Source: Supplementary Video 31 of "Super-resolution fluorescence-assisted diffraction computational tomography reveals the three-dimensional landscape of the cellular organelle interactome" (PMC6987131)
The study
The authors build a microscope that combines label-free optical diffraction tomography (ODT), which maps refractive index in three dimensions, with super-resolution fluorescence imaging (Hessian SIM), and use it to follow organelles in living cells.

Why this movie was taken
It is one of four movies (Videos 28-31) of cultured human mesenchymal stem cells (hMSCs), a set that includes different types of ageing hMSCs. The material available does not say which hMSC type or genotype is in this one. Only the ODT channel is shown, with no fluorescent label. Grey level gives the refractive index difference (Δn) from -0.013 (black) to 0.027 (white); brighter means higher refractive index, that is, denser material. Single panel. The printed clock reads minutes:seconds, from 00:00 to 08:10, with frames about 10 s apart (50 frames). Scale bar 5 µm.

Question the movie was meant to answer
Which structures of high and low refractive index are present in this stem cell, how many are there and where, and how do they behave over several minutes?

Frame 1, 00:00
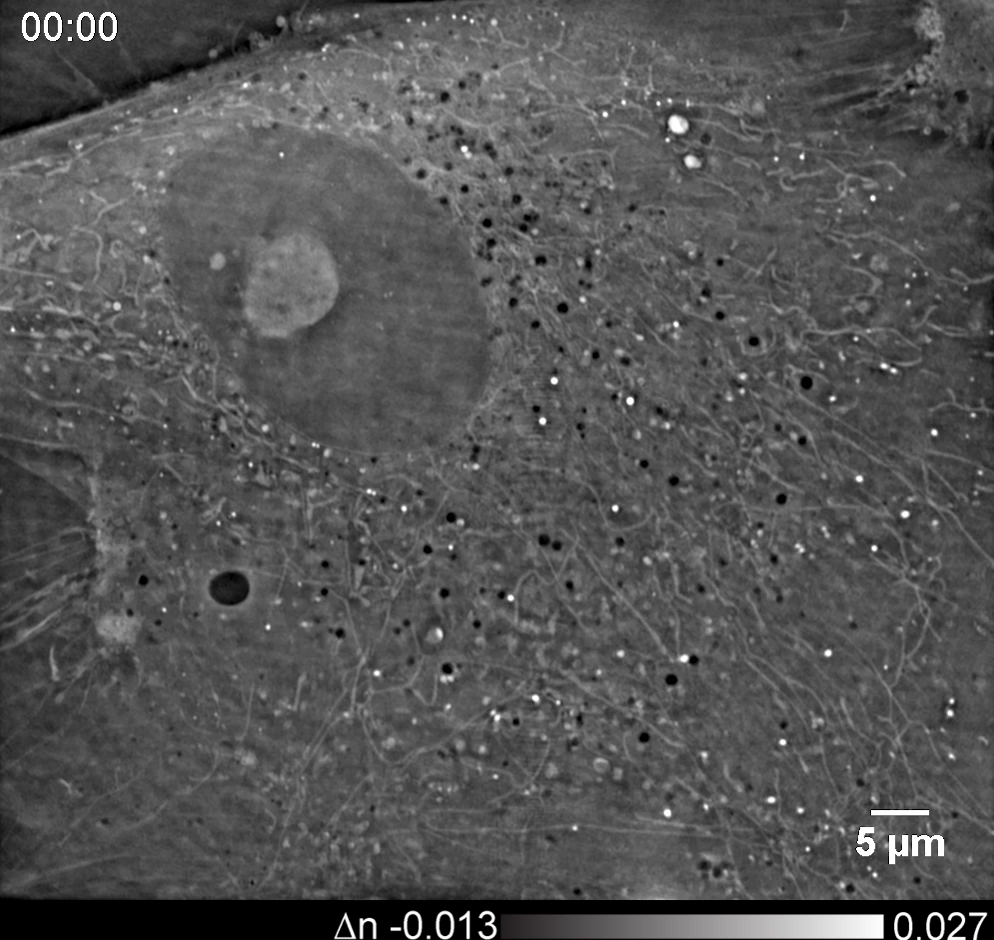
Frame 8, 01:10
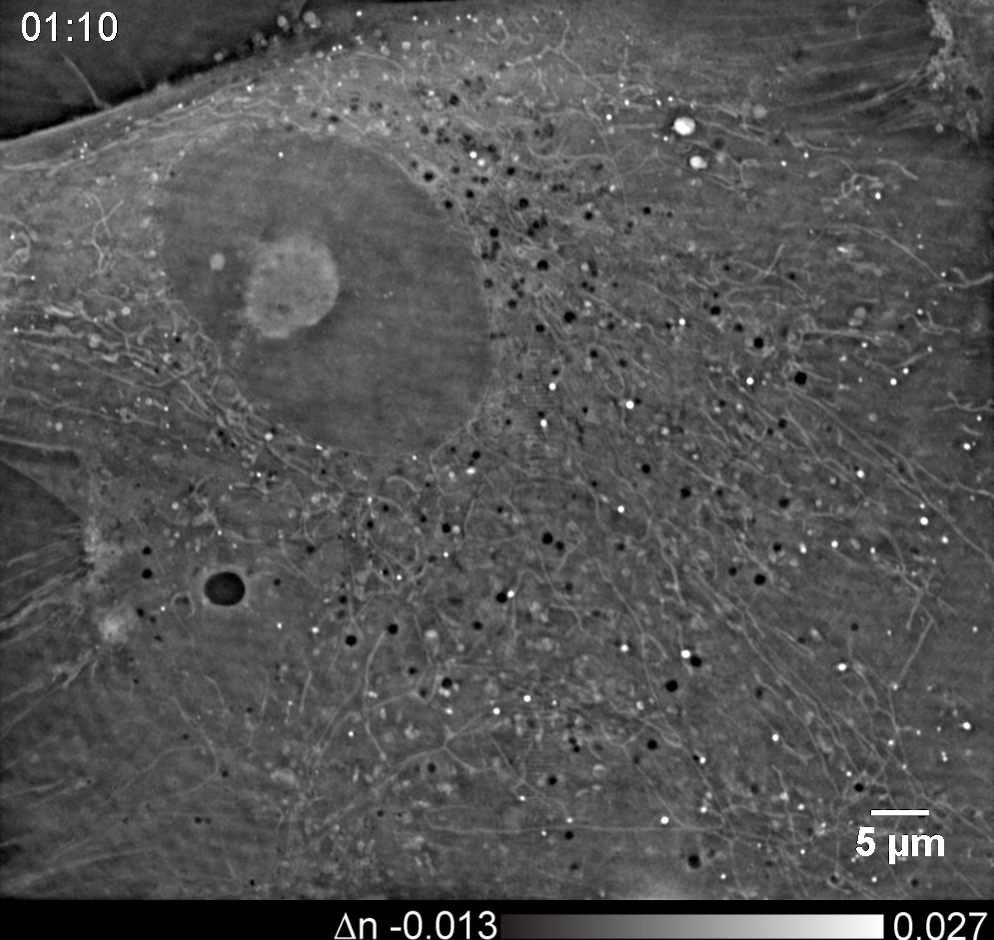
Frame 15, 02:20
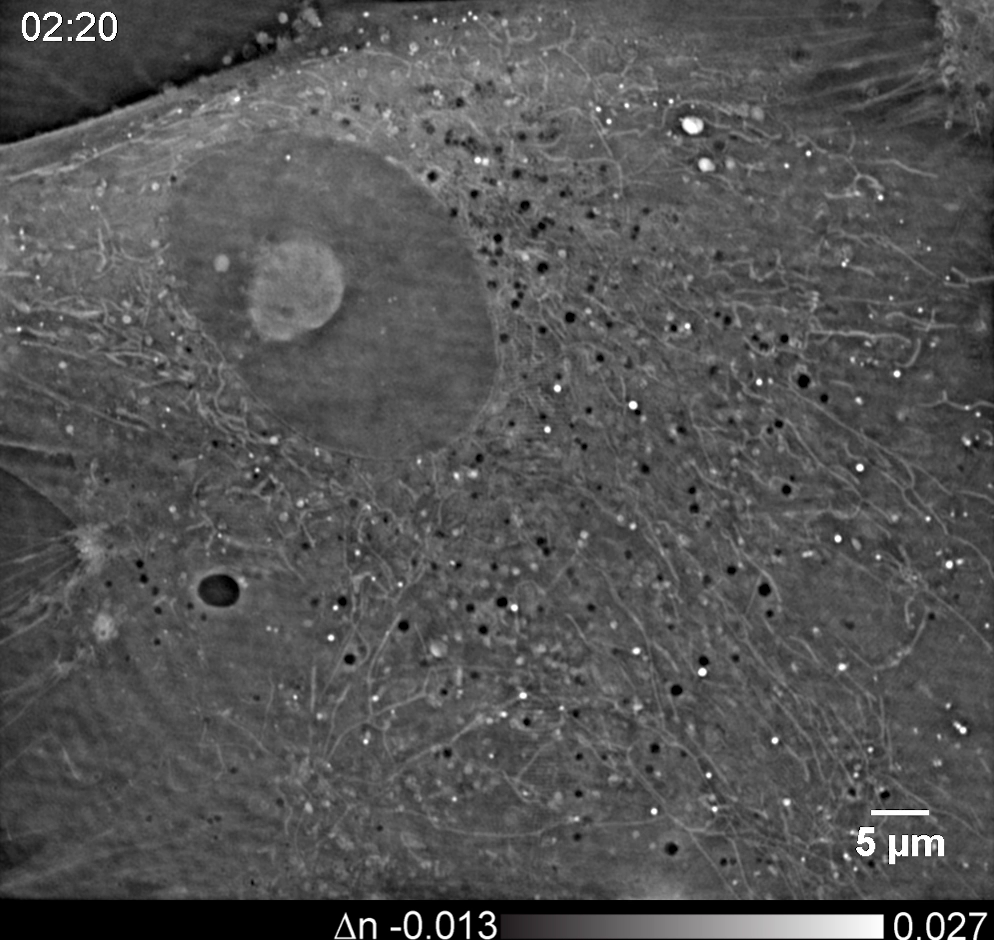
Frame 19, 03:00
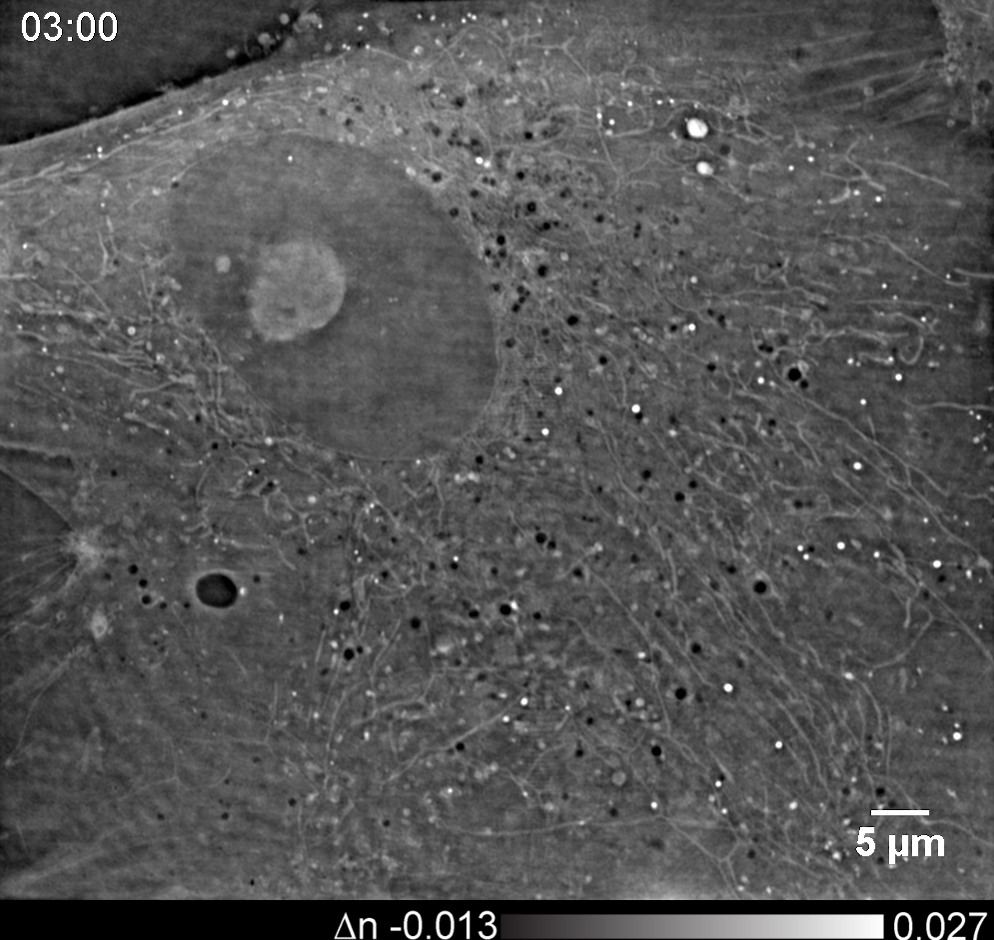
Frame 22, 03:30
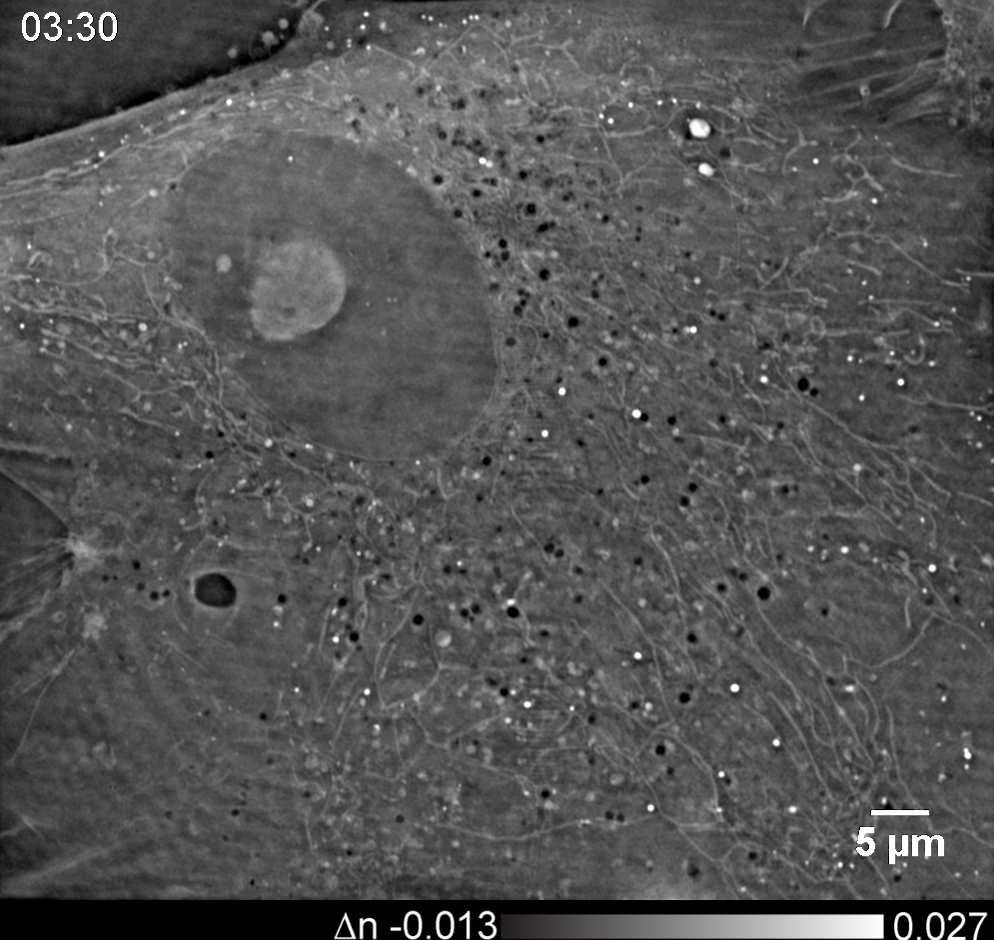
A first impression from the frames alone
A fan of fibres gathers to one dense node that travels outward as the notch closes. At 00:00 the fibres crossing the notch end along a broad, ragged dense edge. By 02:40 to 03:30 they converge like spokes on one compact bright node. The node then moves outward with the closing edge, roughly 5 to 6 µm in all, and flattens into a short streak by 07:00 to 08:10. The notes record the closure but not the focusing of the fibres. Traction gathering fibres into one adhesion, or membrane zippering along retraction fibres, could do this (inference). The node leads the advance rather than being left behind, which suggests it is part of the closing machinery.

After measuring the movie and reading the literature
A bright cell-edge spot shrinks as notch closes
In one stem cell, while a fibre-crossed notch partly fills over eight minutes, its ragged dense rim narrows to one spot that moves outward just behind the advancing edge, losing most of its material on the way.

At the left flank of one stem cell, a dark notch crossed by thin fibres partly fills over eight minutes. The first reader saw fibres gather to one node that travels outward and leads the closure. This is one notch in one cell. Three sibling movies (Videos 28-30) show no second case, and none has a matching closing notch.

First, what goes against it. The node does not lead: the front stays 0.7-1.2 µm ahead throughout. Nor is the narrowing simply gathering. Integrated bright material around the node falls about fourfold. Material near the node rises only until frame 21, by about half of what disappears further along the rim, and then falls too. Fibre focusing passed one test weakly and failed another: a radial score, already above control in frame 1, rose slightly, and a line test showed no trend. Fibre number fell at one position of four.

What is seen: the rim narrows from a spread of 2.6 to 0.5-0.6 µm. The spot travels about 6.0 µm outward, at 0.48 then 0.82 µm/min, while the large vacuole behind moves about 2.8 µm. Near the image border the outermost tracked fibres approach from 10.6 to 6.1 µm. By eye, the late streak is a row of small rings, and a second dense patch fades and leaves rings; my ring counter failed on these.

What is untested: cause and composition. Nothing is labelled. I favour ordinary filling of a gap along edge fibres, with folded edge membrane confined to the shrinking apex (about 60%). A contractile knob is possible (about 12%), and so is a slow change of section height (about 13%), since the nucleolus profile grows by a third and material is lost.

The nearest paper opened is PMC2910478: filopodia merge and myosin II enters a knob at their base, but the product moves inward. Sheets overrunning filopodia, advancing concave edges and several macropinosomes from one ruffle area are also known. What remains new is a single unlabelled example with outward travel.

The source paper does not report it; Supplementary Fig. S15 uses these cells to count vacuoles, and Fig. 5b shows a large vacuole forming at a COS-7 edge.

The deciding experiment: label actin, myosin II, paxillin and membrane, add a fluid dye, record full height, and inhibit myosin or Arp2/3.

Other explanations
1. Myosin-driven traction gathers fibres into an adhesion or contractile knob that is part of the closing machinery (first reader). For: some fibres approach one another; near-node material rises until frame 21; a myosin II knob at the base of merging filopodia is published. Against: the node lags the front; it slides 6 µm, unlike a fixed matrix adhesion (inference); it loses material later. Untested: no labels or inhibitor. About 0.12.

2. Purely passive sweeping of an edge fold, no active role. For: constant offset. Against: fibres also move away from the node. The movie cannot separate this from the best explanation. About 0.10 as a full account.

3. Section-height change or fibres of an underlying neighbour. For: one plane, nucleolus profile +33%, fourfold loss of excess. Against: stable field detail; front and node move together. About 0.13, raised after a check.

4. Two cells sealing together; the fibres' outer ends are outside the frame. Cannot be tested. About 0.05.

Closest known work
Nearest: PMC2910478 (opened). In B16F1 melanoma cells lateral filopodia collide and fuse, and myosin II enters a knob-like structure at their base before they merge into actin arcs. Same: lateral movement, merging, basal knob. Differs: labelled, and the arcs go toward the cell body. Left as new: one unlabelled example in which the knob-like spot moves outward behind a closing notch and loses material.

PMC4167701 (opened): lamellipodia overrun filopodia adhesions in fibroblasts; same sheet-over-fibre filling, no single travelling node.
PMC10482382 (opened): concave MDCK colony edges advance by actin cables; multicellular, no fan.
PMC8355319 (opened): macropinosomes from colliding ruffles, often several per ruffle area; macrophages, no notch.
PMC8185649 (opened): WAVE complex at closing transcellular holes; full holes, no fan.
PMC12527913, PMC4309897: listing and opening lines only.

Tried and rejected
Ridge-line convergence: no trend; lamella wrinkles may add noise, so a weak negative, but it counts against focusing. Fixed-threshold apex detection: leaked into cytoplasm, not used. First fibre tracker: jumped onto the cell margin; replaced, still unreliable at x = 20-30. Ring counter: failed on visible rings. Rigid registration of notch fibres: unstable. My earlier claim that compaction was 'redistribution and not a simple change in brightness' was rejected after integrating the excess. Rings feeding dark vacuoles: not tracked, not claimed.

